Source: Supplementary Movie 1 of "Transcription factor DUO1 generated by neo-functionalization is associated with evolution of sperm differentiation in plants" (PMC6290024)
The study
The authors examine transcription factors expressed during male gamete development in the liverwort Marchantia polymorpha and other plants and algae. One of them is the RWP-RK factor MpMID, which they knocked out (Mpmid-1ko).

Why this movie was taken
It is one of a pair showing sperm from wild-type and Mpmid-1ko males. Mature male reproductive branches release sperm into water, and these are filmed live with a microscope camera. By the methods, the illumination is dark-field, so objects that scatter light look bright on black; no fluorescent marker is mentioned. Single panel. The genotype is unsure: the description's heading says wild type, but its text says Mpmid-1ko, and Movie 2 has the opposite mismatch. The text gives 20 frames per second for 6 s for this movie and 4 frames per second for 30 s for the other; 121 frames fit either, so the timing is also unsure. The printed scale bar reads 100 pixels (in Japanese), with no length in µm.

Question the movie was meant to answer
How do the discharged sperm behave in water, and does this depend on MpMID?

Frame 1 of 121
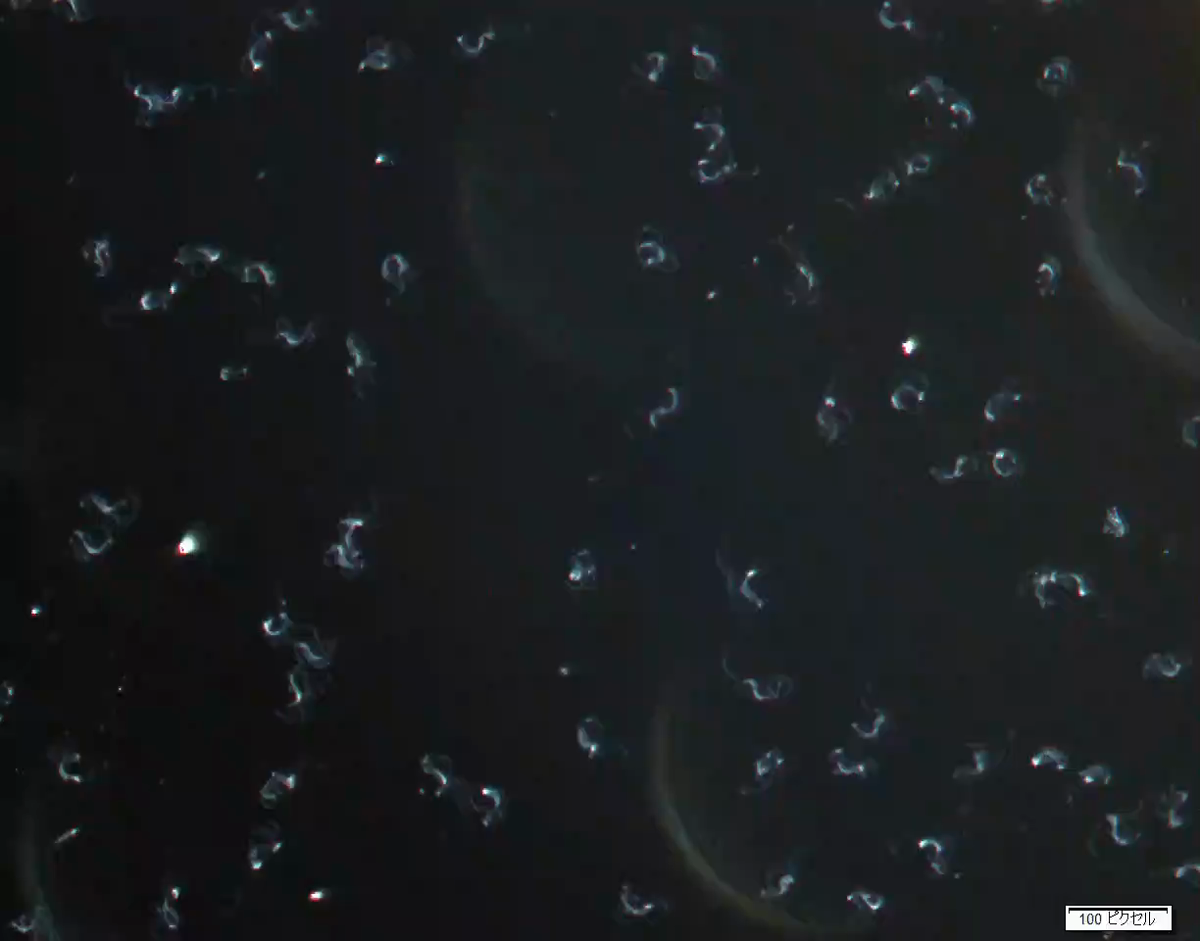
These are liverwort sperm, released from the antheridia of a Marchantia male branch into water, the medium they must cross to reach an egg. From other work, each sperm is a slender coiled cell: its condensed nucleus lies along a ribbon of microtubules, two flagella arise near the front beside a mitochondrion, and most of the cytoplasm is discarded during maturation. Dynein motors, powered by ATP, bend the flagella and drive the cell forward, and in bryophytes attractants from the female organ can steer it. The experiment asks whether a male-expressed RWP-RK factor, MpMID, is needed to build sperm that swim. In the green alga Chlamydomonas, the related protein MID specifies the minus mating type.

Here dozens of sperm are already free and well dispersed, so release has succeeded in this male, whichever genotype it is. Most cells scatter light as thin crescents, rings or S-shaped threads, showing that they have elongated and coiled rather than remained round. Faint filaments and haze beside many bodies are probably flagella, perhaps beating during the exposure, although motion blur of the body would look similar. The few compact bright spots could be rounded cells or debris. One frame cannot establish swimming; displacement in later frames will test it.

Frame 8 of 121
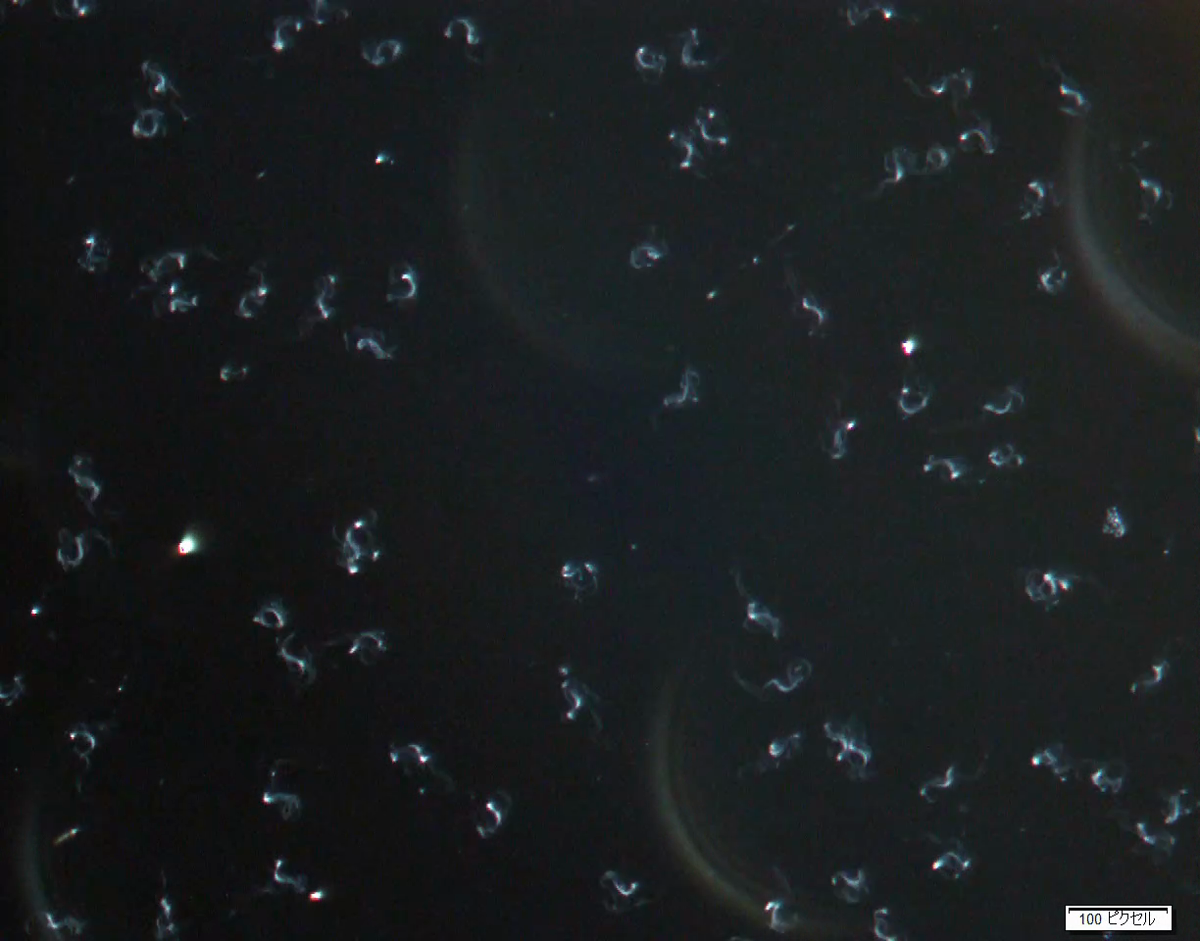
These sperm are motile: their bodies turn from crescent to ring to S-shape from one frame to the next, and many shift by up to about a body length, in different directions. The compact bright spots and one granular clump keep their place, so bulk flow or stage drift cannot explain this, and Brownian motion would hardly reorient cells this large so fast. The changing outlines probably show stiff, coiled cells rolling and tumbling, presented at new angles, as dynein-driven flagella beat; fine filaments extending from several bodies fit flagella.

Progress is uneven. Some cells mainly turn near one spot, perhaps held by the glass or swimming in tight circles, while others advance. Two neighbours come together and stay overlapped, either tangled or at different depths. No shared heading suggests an attractant gradient. The bright spots now look more like debris or stuck, immotile cells. Speed remains unknown, since seven frame intervals could be 0.35 or 1.75 s, and motility alone does not settle the genotype.

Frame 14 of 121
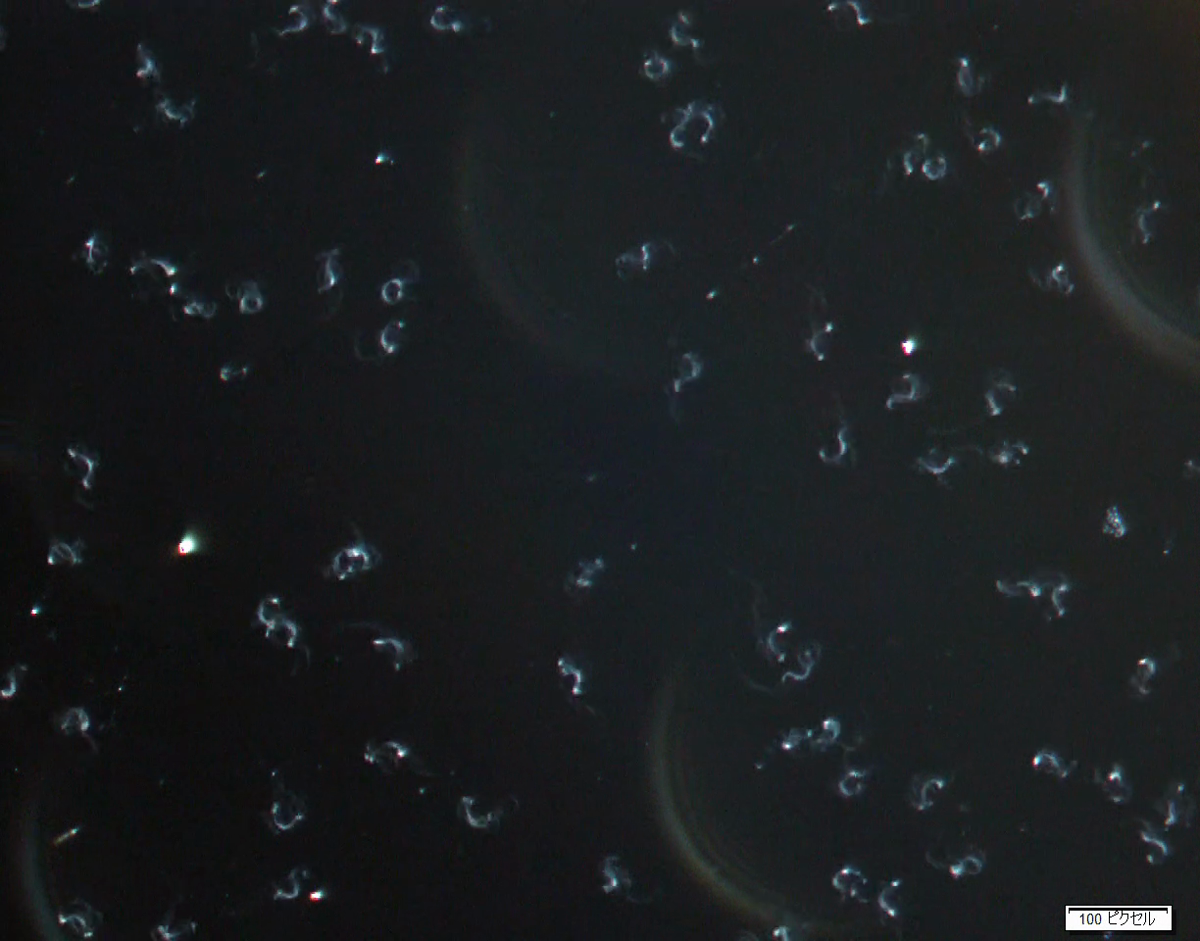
The sperm keep swimming, but they turn more than they travel. Their outlines change almost every frame, while most bodies shift by less than a body length over six frames, in unrelated directions. Flagellar thrust seems to go largely into rolling and circling, perhaps because cells swim against the glass or lack a cue to straighten their paths.

One sperm supplies a useful contrast: it keeps nearly the same S-shaped, looped outline, yet advances loop-first by about half a body length, with a long, distinct filament, probably a flagellum, curving out behind, while its neighbour changes outline beside it. It is therefore swimming without rolling. That supports reading the changing outlines elsewhere as stiff, coiled bodies being rotated, and shows that rolling is not essential for progress.

Encounters are fluid. Two overlapping groups open into separate cells, one of which moves up against another neighbour, while other pairs close up. These look like brief contacts or crossings at different depths, not lasting tangles. The bright spots and granular clump stay put. None of this resolves the genotype.

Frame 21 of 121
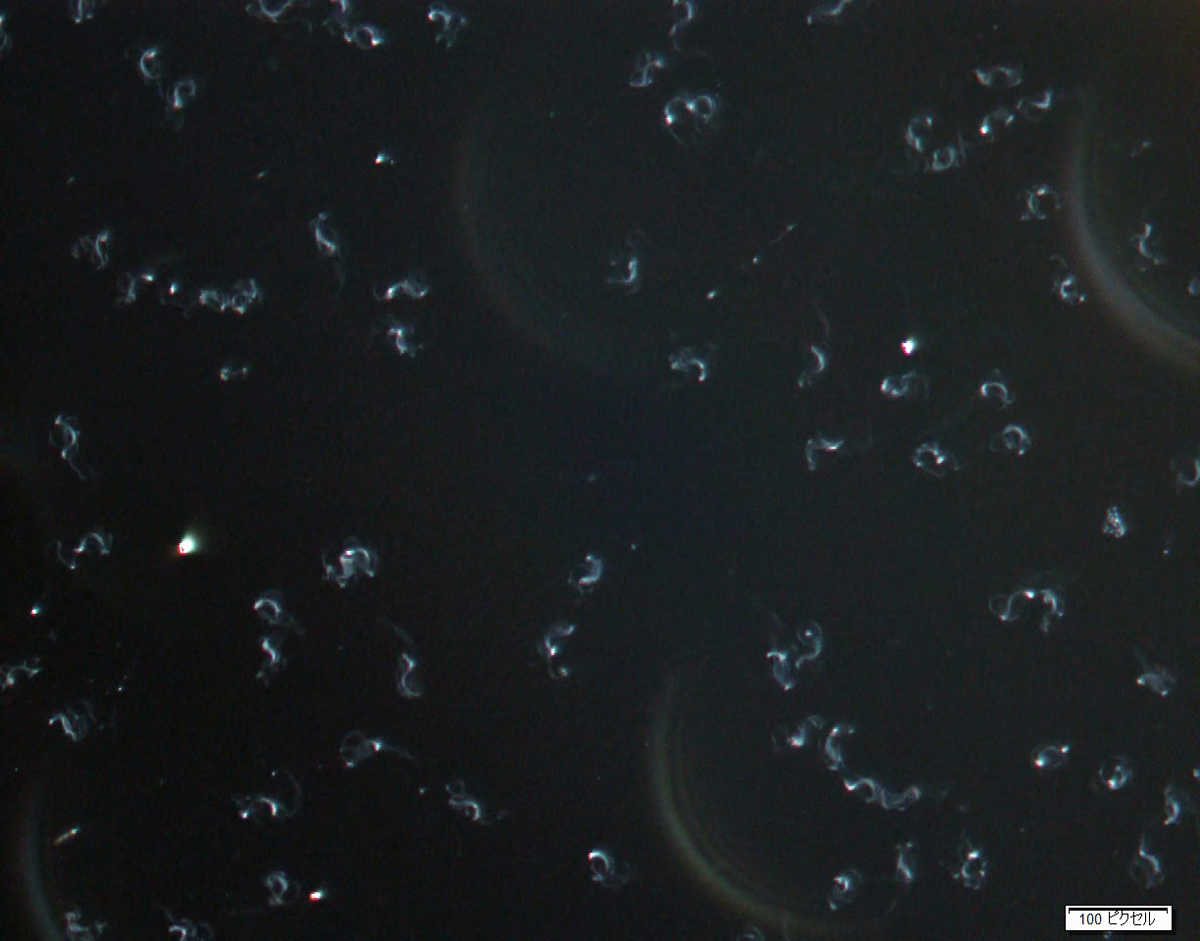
These sperm are still converting flagellar work mainly into turning, but a few now show slow, steady progress. One rotates from lying crosswise to lengthwise and advances a fraction of a body length, with a long filament extending behind it; another creeps the opposite way, also trailing a filament. If these are flagella, they probably sweep back past the body, as known for bryophyte sperm, whose flagella attach near the front. A small two-lobed object keeps its place and outline while sperm around it tumble, so it is probably an immotile cell or debris.

The non-rolling sperm keeps its S-shape and loop and moves on by about half a body length or more, although a neighbour now overlaps it and partly hides its filament. Its heading bends steadily to one side as it goes, so it swims along a curve with the same face toward the viewer, as a cell with an uneven flagellar beat would if it did not roll.

Contacts also vary in duration. One overlapping pair separates and other sperm converge, including several forming a loose chain, but a few groups remain together while their outlines change. Some may therefore be lightly entangled, and not merely crossing. Independent headings still suggest no shared steering cue.

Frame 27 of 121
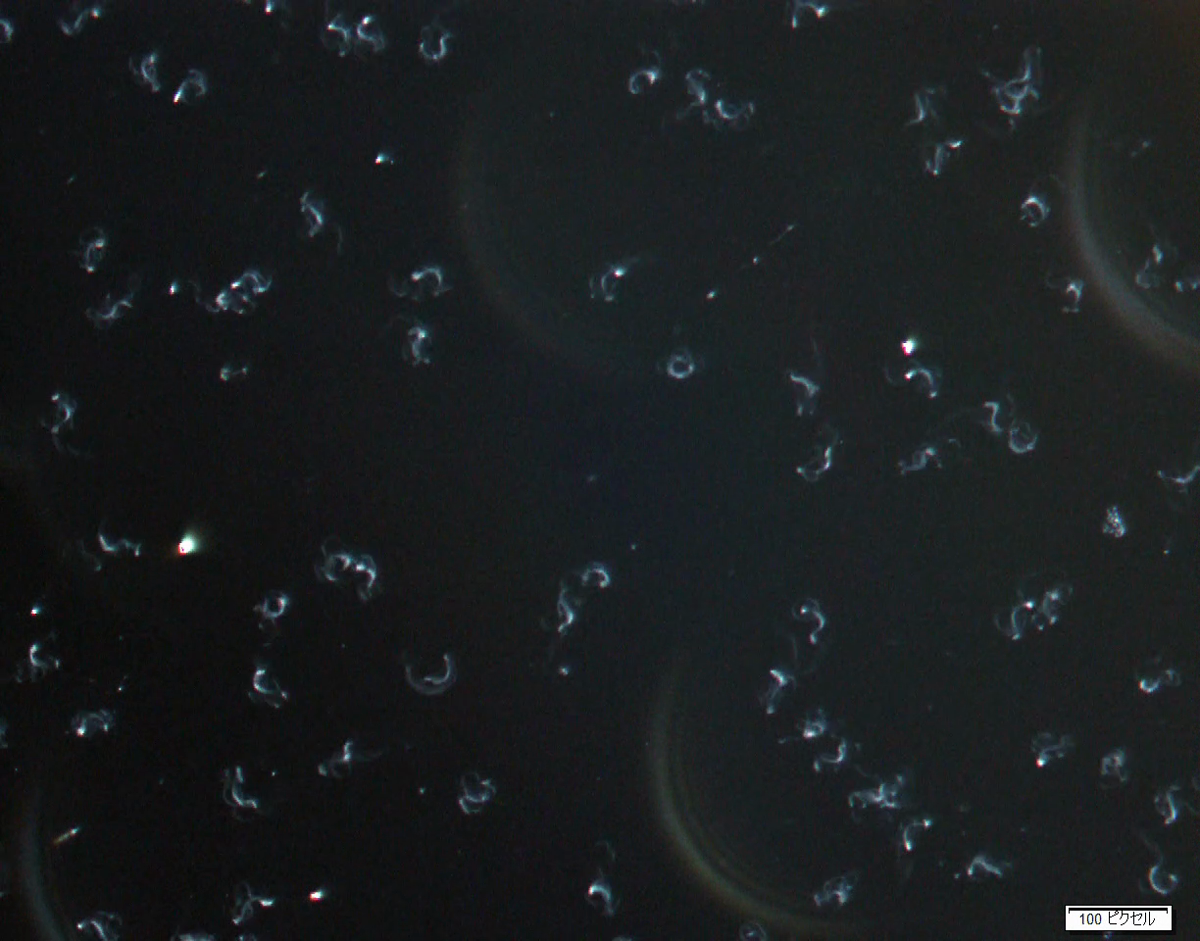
The sperm continue to roll and turn with little net travel, and one cell now shows a turn from start to finish. It begins lengthwise with a long filament trailing, swings round over successive frames, and ends as a wide, smooth arc with a fainter outer curve, the straight trailing filament no longer visible. Its flagellum has probably swept round beside the coiled body, as expected if uneven thrust pushes the cell into a tight circle; a tilt of the coil could add to the effect. By contrast, a sperm near one of the fixed bright spots advances roughly half a body length, with its filament still trailing, so steady forward thrust is possible.

Contacts keep reshuffling. A ring-like pair opens into two cells, and an overlapping knot proves to be two sperm that stay side by side while each changes outline, which fits contact or light entanglement. Elsewhere, separate neighbours converge. Headings remain unrelated, and the genotype stays unresolved.

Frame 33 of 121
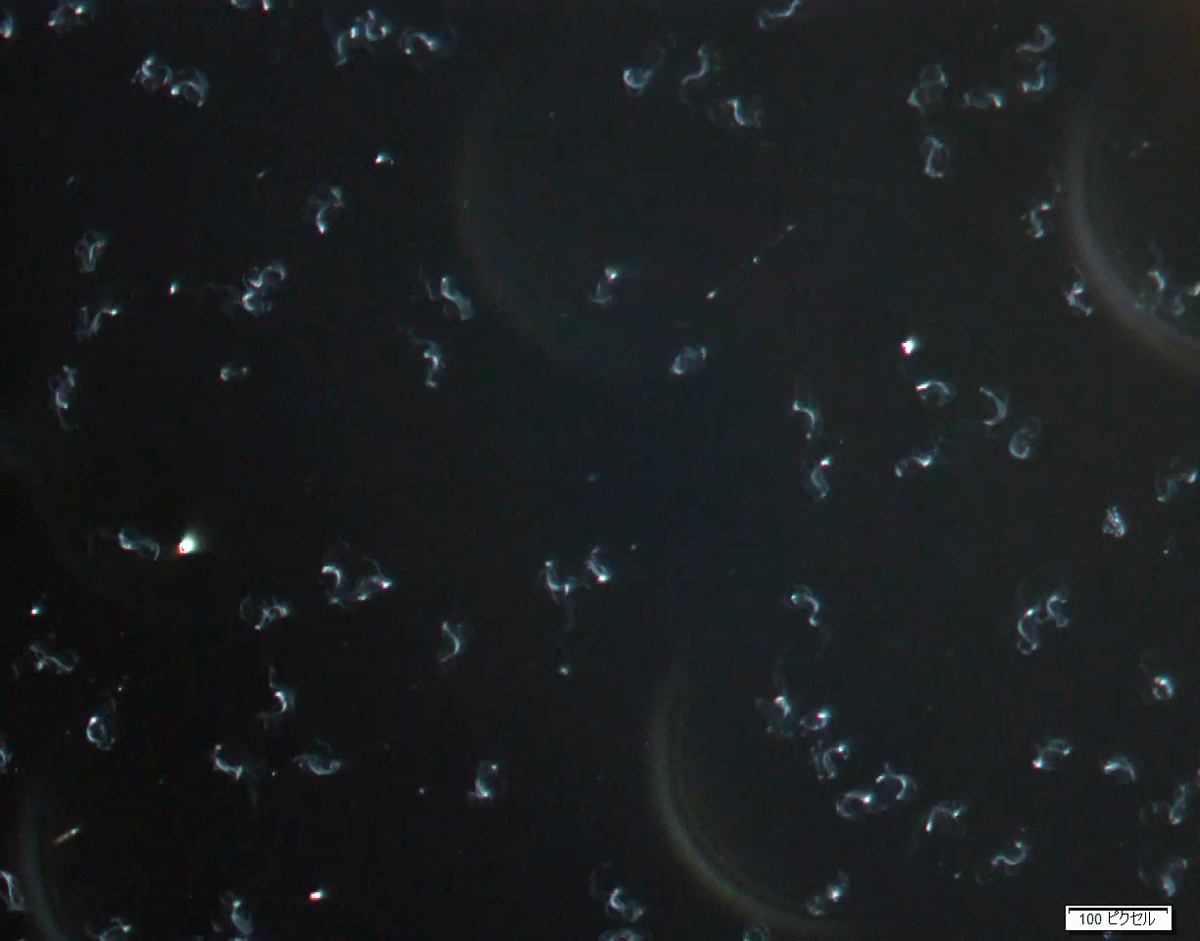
Most sperm seem to roll around their own long axes while creeping forward, as expected when flagellar force turns a stiff, corkscrew-shaped body. The clearest case is the sperm nearing the brightest fixed spot: its outline switches from S to arch and back to S, yet it keeps its heading, moves a fraction of a body length, and trails a faint filament, probably a flagellum. Another cell stays a clean ring for several frames, then tips into a slanted oval almost in place, which fits a coil first seen end-on.

The wide-arc sperm is a different case. It travels about a body length and keeps curving the same way, its body reorienting from crosswise to lengthwise as its outline shortens. Its turn was thus part of a curved swimming path and not a momentary tilt of the coil; a lopsided flagellar beat is the likely cause.

Two overlapping groups open into separate cells, so those contacts were reversible, while a few pairs remain together as both partners change outline, perhaps lightly entangled. Headings stay unrelated, and nothing here distinguishes the genotypes.

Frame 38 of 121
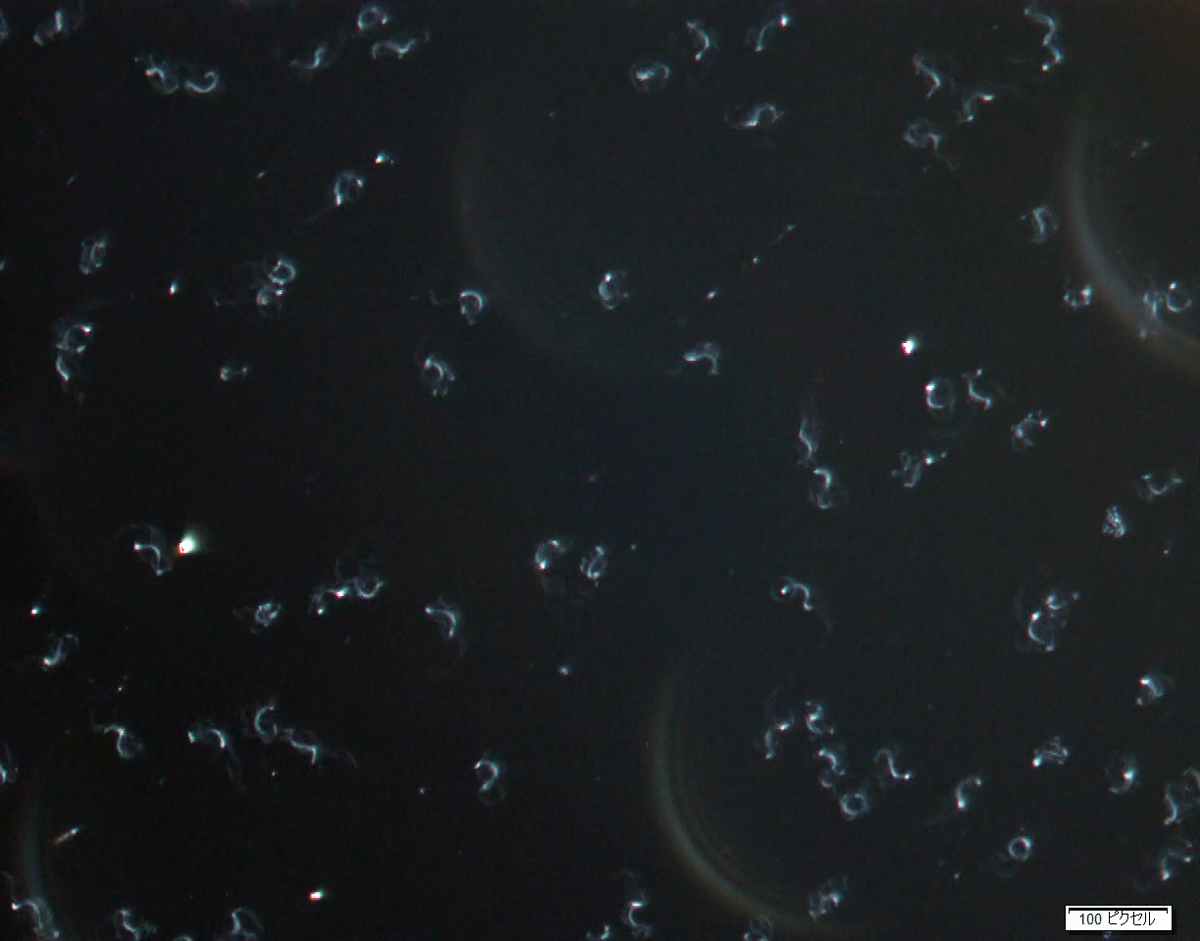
Roll and forward thrust still come out in different proportions from cell to cell. The sperm approaching the brightest fixed spot gains a little ground, then stalls beside it; its body arches and tilts while its faint filament curves round instead of trailing. Contact with the object may have blocked it, although this could be another spontaneous turn, since free sperm also turn. A second cell, heading toward a smaller fixed spot, moves about half a body length with its filament behind, so forward progress remains possible. Elsewhere an S-shaped sperm becomes a clean ring almost in place, the reverse of the earlier ring-to-oval change and further support for a stiff coil being rotated.

Two pairs of neighbours draw together, one ending nearly end to end. Another linked pair rearranges from side by side to a chain without parting, which favours real contact or light entanglement over chance overlap. The two-lobed object remains still. Genotype stays unresolved.

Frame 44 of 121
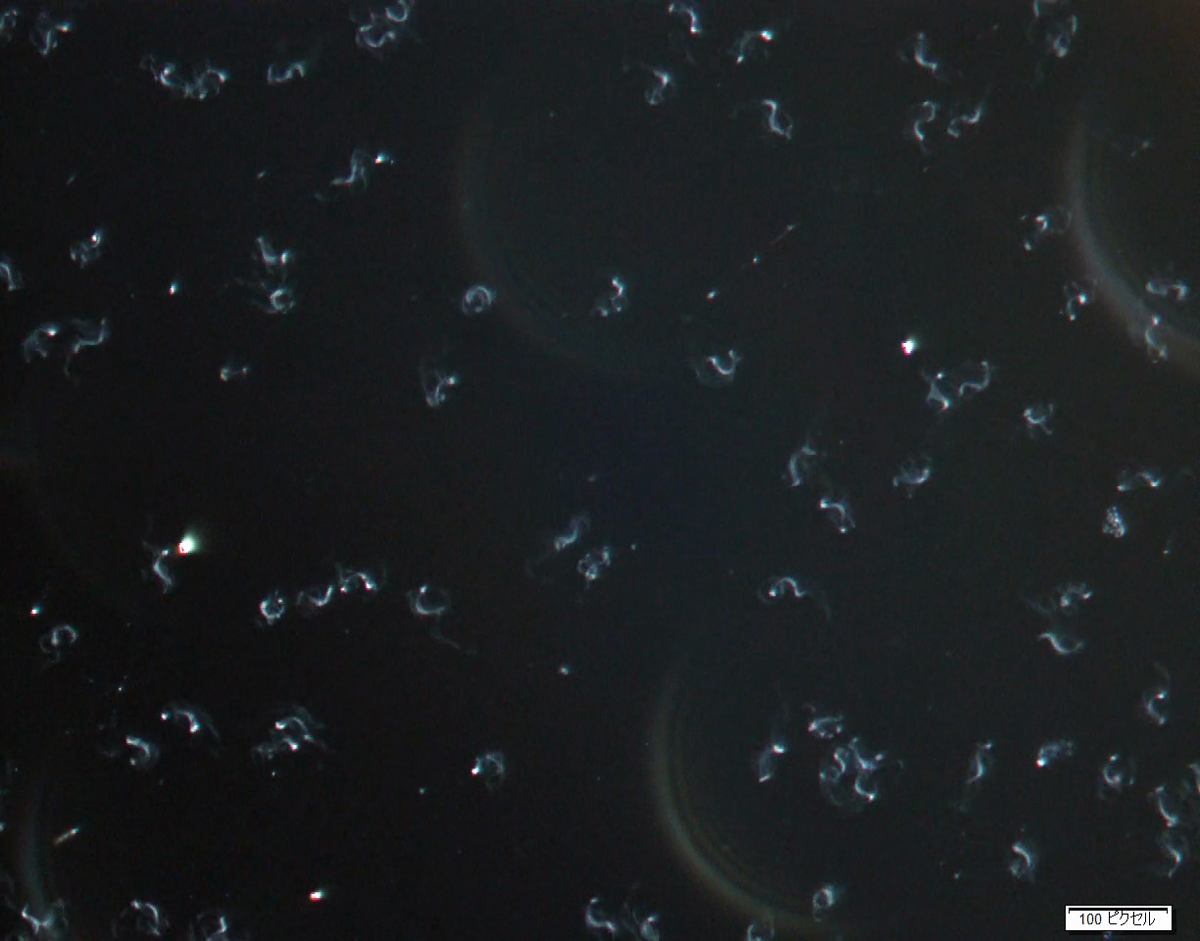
The sperm keep rolling and creeping, but the non-rolling one again shows what little rotation looks like. It holds the same arched outline and long trailing filament throughout while neighbours change shape almost every frame, and it advances about a third of a body length along its curve. That is slower than before, so its flagellar drive may have dipped, but it has not stopped; what sets it apart is the absence of rolling.

The sperm heading for the smaller fixed spot reaches it with its front end, its filament still behind. The one stalled at the brightest spot swings lengthwise without getting past, which favours contact, though not adhesion, since its body still turns. Another cell advances about half a body length while its outline closes into a ring, filament trailing, so roll and forward thrust can occur together.

Two overlapping pairs open into separate cells, and an almost end-to-end pair parts, so close contact usually proves reversible. Meanwhile a loose chain tightens into a knot of about three sperm, perhaps by chance encounter or light flagellar tangling. The genotype stays unresolved.

